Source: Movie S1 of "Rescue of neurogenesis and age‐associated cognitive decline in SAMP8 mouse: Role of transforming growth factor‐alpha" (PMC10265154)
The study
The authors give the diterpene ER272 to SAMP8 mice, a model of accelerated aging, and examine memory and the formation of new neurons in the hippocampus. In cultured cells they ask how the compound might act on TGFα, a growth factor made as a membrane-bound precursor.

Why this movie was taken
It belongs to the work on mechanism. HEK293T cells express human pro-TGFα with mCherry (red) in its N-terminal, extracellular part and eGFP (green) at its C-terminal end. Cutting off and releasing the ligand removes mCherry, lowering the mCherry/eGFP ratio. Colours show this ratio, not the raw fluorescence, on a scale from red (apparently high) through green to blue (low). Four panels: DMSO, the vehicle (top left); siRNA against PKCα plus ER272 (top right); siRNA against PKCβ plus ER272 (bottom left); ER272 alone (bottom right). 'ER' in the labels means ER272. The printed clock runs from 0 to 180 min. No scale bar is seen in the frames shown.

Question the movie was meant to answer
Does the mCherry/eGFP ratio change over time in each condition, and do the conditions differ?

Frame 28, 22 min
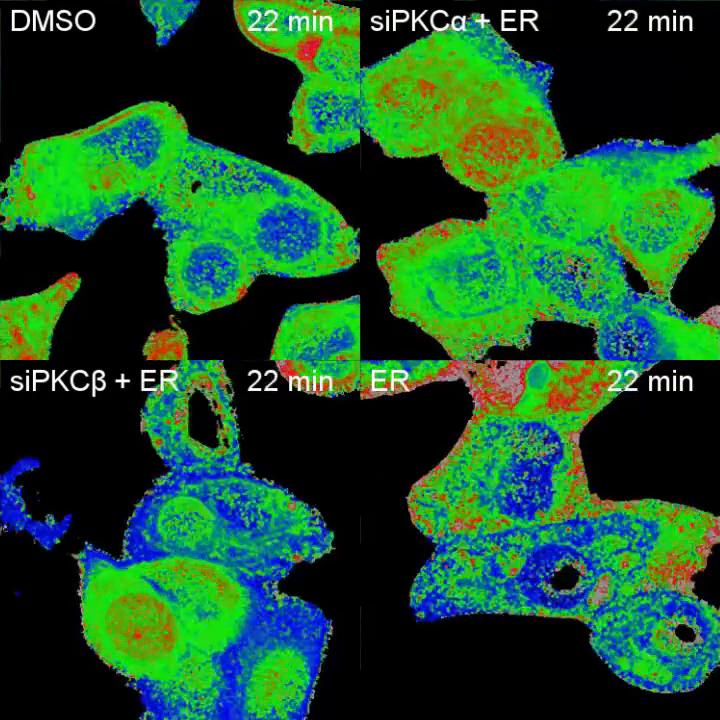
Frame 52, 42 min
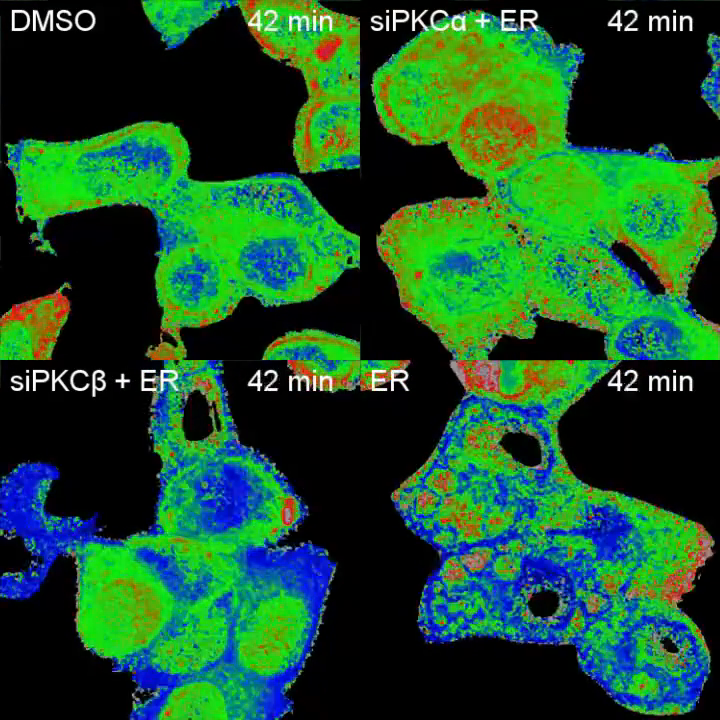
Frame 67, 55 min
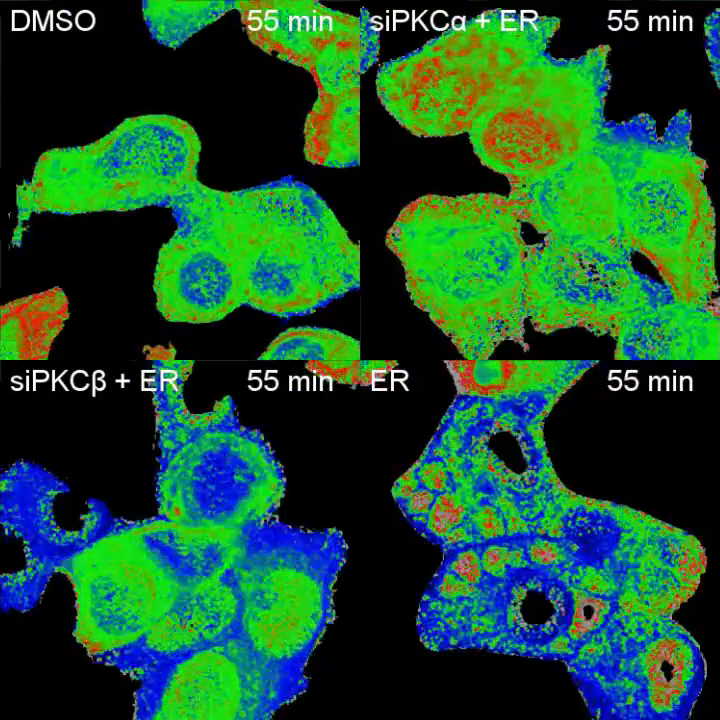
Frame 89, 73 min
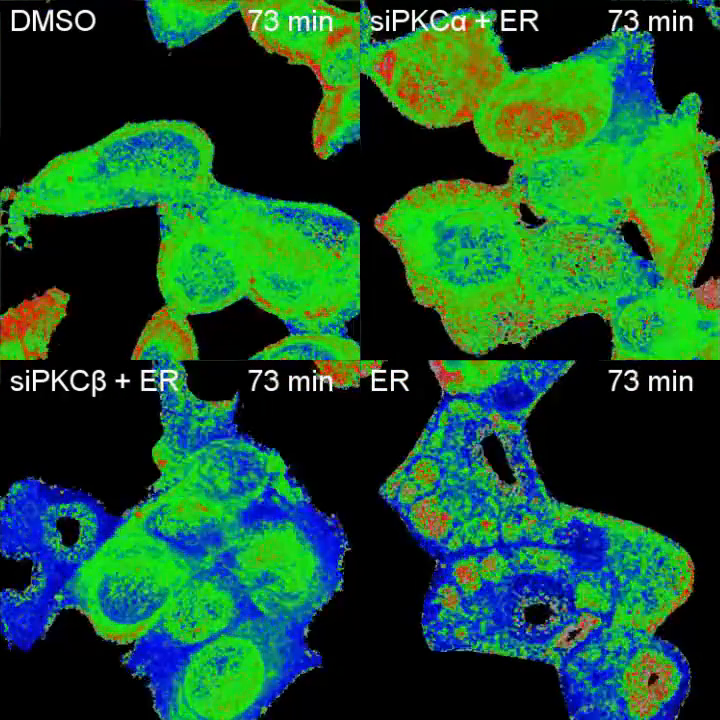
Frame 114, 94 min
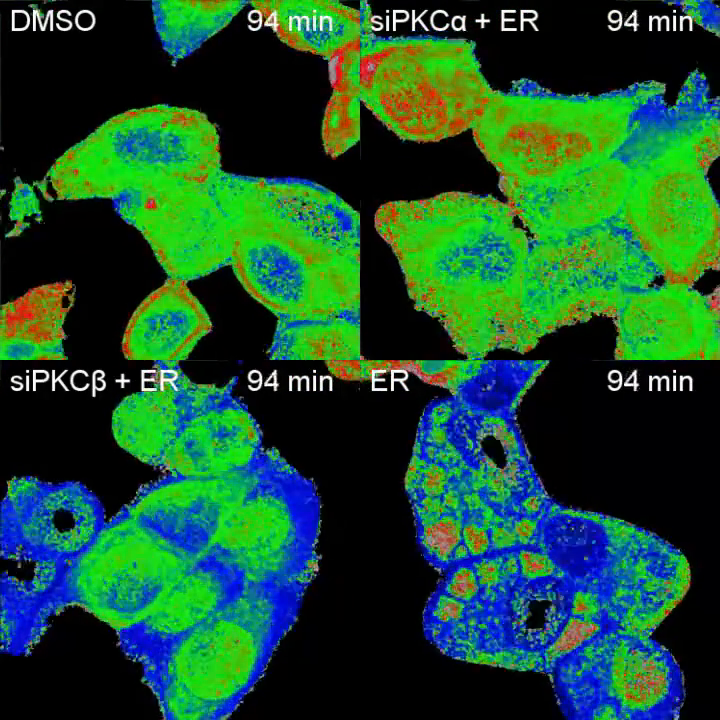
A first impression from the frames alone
The bodies may be closed compartments where mCherry is cut off but trapped. Seen: bodies keep a high ratio while the surrounding cytoplasm falls, and some later fade. Established: in a type I membrane protein the N-terminal mCherry faces the lumen and the C-terminal eGFP faces the cytosol. Lumenal acid therefore should not quench eGFP on the limiting membrane, so my acid-tolerance explanation needs the reporter to be sorted into internal vesicles. Inference: cleavage inside an endosome or vacuole would leave mCherry in the lumen while the eGFP stub is recycled or degraded, so a high ratio could mark shedding that is not yet released. Intact reporter, red autofluorescence or poor eGFP signal remain possible.

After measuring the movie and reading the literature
High-ratio bodies after ER272: trapped ligand untested
In one filmed field of cells given the compound ER272, rounded bodies about 2 micrometres wide keep an apparently high red-to-green ratio while the rest of the cell falls, but whether they hold trapped, cut-off growth factor or are simply dim or acidic vacuoles cannot be told from this movie.

The deciding tests could not be run: there are no separate channels after 0 min, no bafilomycin, no uncleavable reporter and no reporter-free cells. What follows is one field per condition.

In the reporter, mCherry lies outside the cell or in organelle lumens and eGFP faces the cytosol, so shedding lowers the red-to-green ratio. In the ER272 panel the decoded mean falls from 1.00 to 0.68, as in the paper's plot. Rounded bodies about 2 µm wide resist this fall: their cores stay at the top of the scale while cytoplasm drops from 0.65 to 0.55. The detector gives 8-12 hits per frame here and about 0-3 elsewhere, but some are nuclear speckle, 3 of 7 in frame 1. The observation stands, except that bodies are present from frame 1 and so cannot all result from the later fall.

Do they hold trapped mCherry? In the only raw image, Fig. 6g1 at 0 min, 2 of the 3 early bodies coincide with a dark void rimmed in yellow-green and a dim brown-red patch; the third lies near a small ring with a dark centre. Two later bodies show black, below-threshold centres. I infer that dim vacuoles whose ratio is set by a small red excess are the likeliest reading, a known weakness of ratio imaging. Several measurements go against it. Only 105 of 786 detections touch a black hole, pixel noise is not raised in most bodies, and dim nuclei are blue. I give it 42%.

The strongest biological rival is in print. The NRG1 reporter with the same layout makes mCherry-only dots in HEK293T cells. Bafilomycin A1 abolishes them and reveals Rab7-positive two-colour vacuoles, and the dots occurred without mCherry-tagged cleavage fragments. Acid quenching is thus possible for a cytosolic tag, contrary to the first reader's objection. Uptake of shed mCherry is also possible, since a phorbol ester stimulates macropinocytosis.

Trapped cleavage with eGFP at the rim predicts a low-ratio shell. It appeared in 95 of 775 detections. The same test found an artificial dip of 0.3 in 529 and of 0.2 in 370. A strong rim is therefore unlikely, a faint one remains possible, and a recycled or degraded stub would leave none. The idea is not refuted, but no measurement favours it over acid quenching or dim vacuoles.

The paper prints the bodies in Fig. 6g and does not discuss them. Beyond the NRG1 precedent, what remains new is their size, the TGFα reporter and their course under ER272. Neither their nature nor a causal link to ER272 is established.

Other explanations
(a) Acid or lysosomal compartments where eGFP is quenched or degraded and mCherry survives, about 30%. For: in HEK293T cells the NRG1 reporter with the same tag layout makes mCherry-only dots. Bafilomycin A1 removes them and reveals Rab7-positive vacuoles carrying both colours. This weakens the first reader's topological objection to quenching. Against: those were dots, these are about 2 µm and the early ones are dim; no pH data here.

(b) The first reader's idea, cleavage inside a closed compartment with mCherry trapped and eGFP left at the rim or recycled, about 10%. For: a red-tinged lumen and yellow-green rim at 0 min. Against: a shell lower than distant cytoplasm by more than 0.05 was found in only 95 of 775 detections, and the mean shell was higher by 0.055-0.082. The same test recovered an artificial 0.3 dip in 529 of 775 and a 0.2 dip in 370 of 775, so a strong rim is unlikely but a faint one is not excluded, nor is the recycled-stub version. Three bodies precede the fall in ratio. The NRG1 red-only dots occurred without mCherry-tagged cleavage fragments.

(c) Uptake of mCherry already shed into the medium, about 10%. For: a phorbol ester triggers macropinocytic cups within minutes in SW480 cells, and ER272 is a 12-deoxyphorbol. Against: bodies exist in frame 1.

(d) Intact reporter in red-rich organelles, or autofluorescence, about 8%. Against: dim sites at 0 min. No reporter-free cells shown.

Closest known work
Nearest: PMC4929465 (opened), N-CISSOR, mCherry-NRG1-GFP in HEK293T with PMA. Same: tag layout, cell type, ratio imaging, red-only intracellular bodies. Differs: NRG1 not TGFα, dots not about 2 µm bodies, and bafilomycin evidence for GFP quenching. Left as new: only the size, the TGFα reporter and the time course under ER272.
PMC8115324 (opened): same group, same reporter and ER272, ratio fall and red signal in the medium. The passages read mention no bodies; its movies were not seen.
PMC8418531 (opened): false ratios from low signal. Differs: FRET sensors, cell edges.
PMC10615368 (opened): PMA stimulates macropinocytosis within minutes. Differs: no shedding reporter.
PMC4237969 (opened): APP reaches lysosomes and is processed there. Differs: other substrate and enzyme.
PMC1976612 (opened): intracellular TGFα moves to the apical region holding ADAM17. No trapped product in the passages read.
PMC3931630 (abstract only): lysosomes can release mCherry from fusions and quench tags.

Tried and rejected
Movie brightness as a proxy for fluorescence: flat across cells, so unusable. Pixel noise as a proxy for dimness: did not support it (body 0.16-0.25, cytoplasm 0.20-0.31 in most), and is confounded by ceiling saturation. Tight-gate tracking broke up quickly for most bodies. Loose-gate tracking from frame 1 may jump between neighbours and lost one body by about frame 34. Contact with black holes as a general sign of dimness: only 105 of 786. Rim test: no strong low-ratio shell; sensitivity checked with artificial dips.

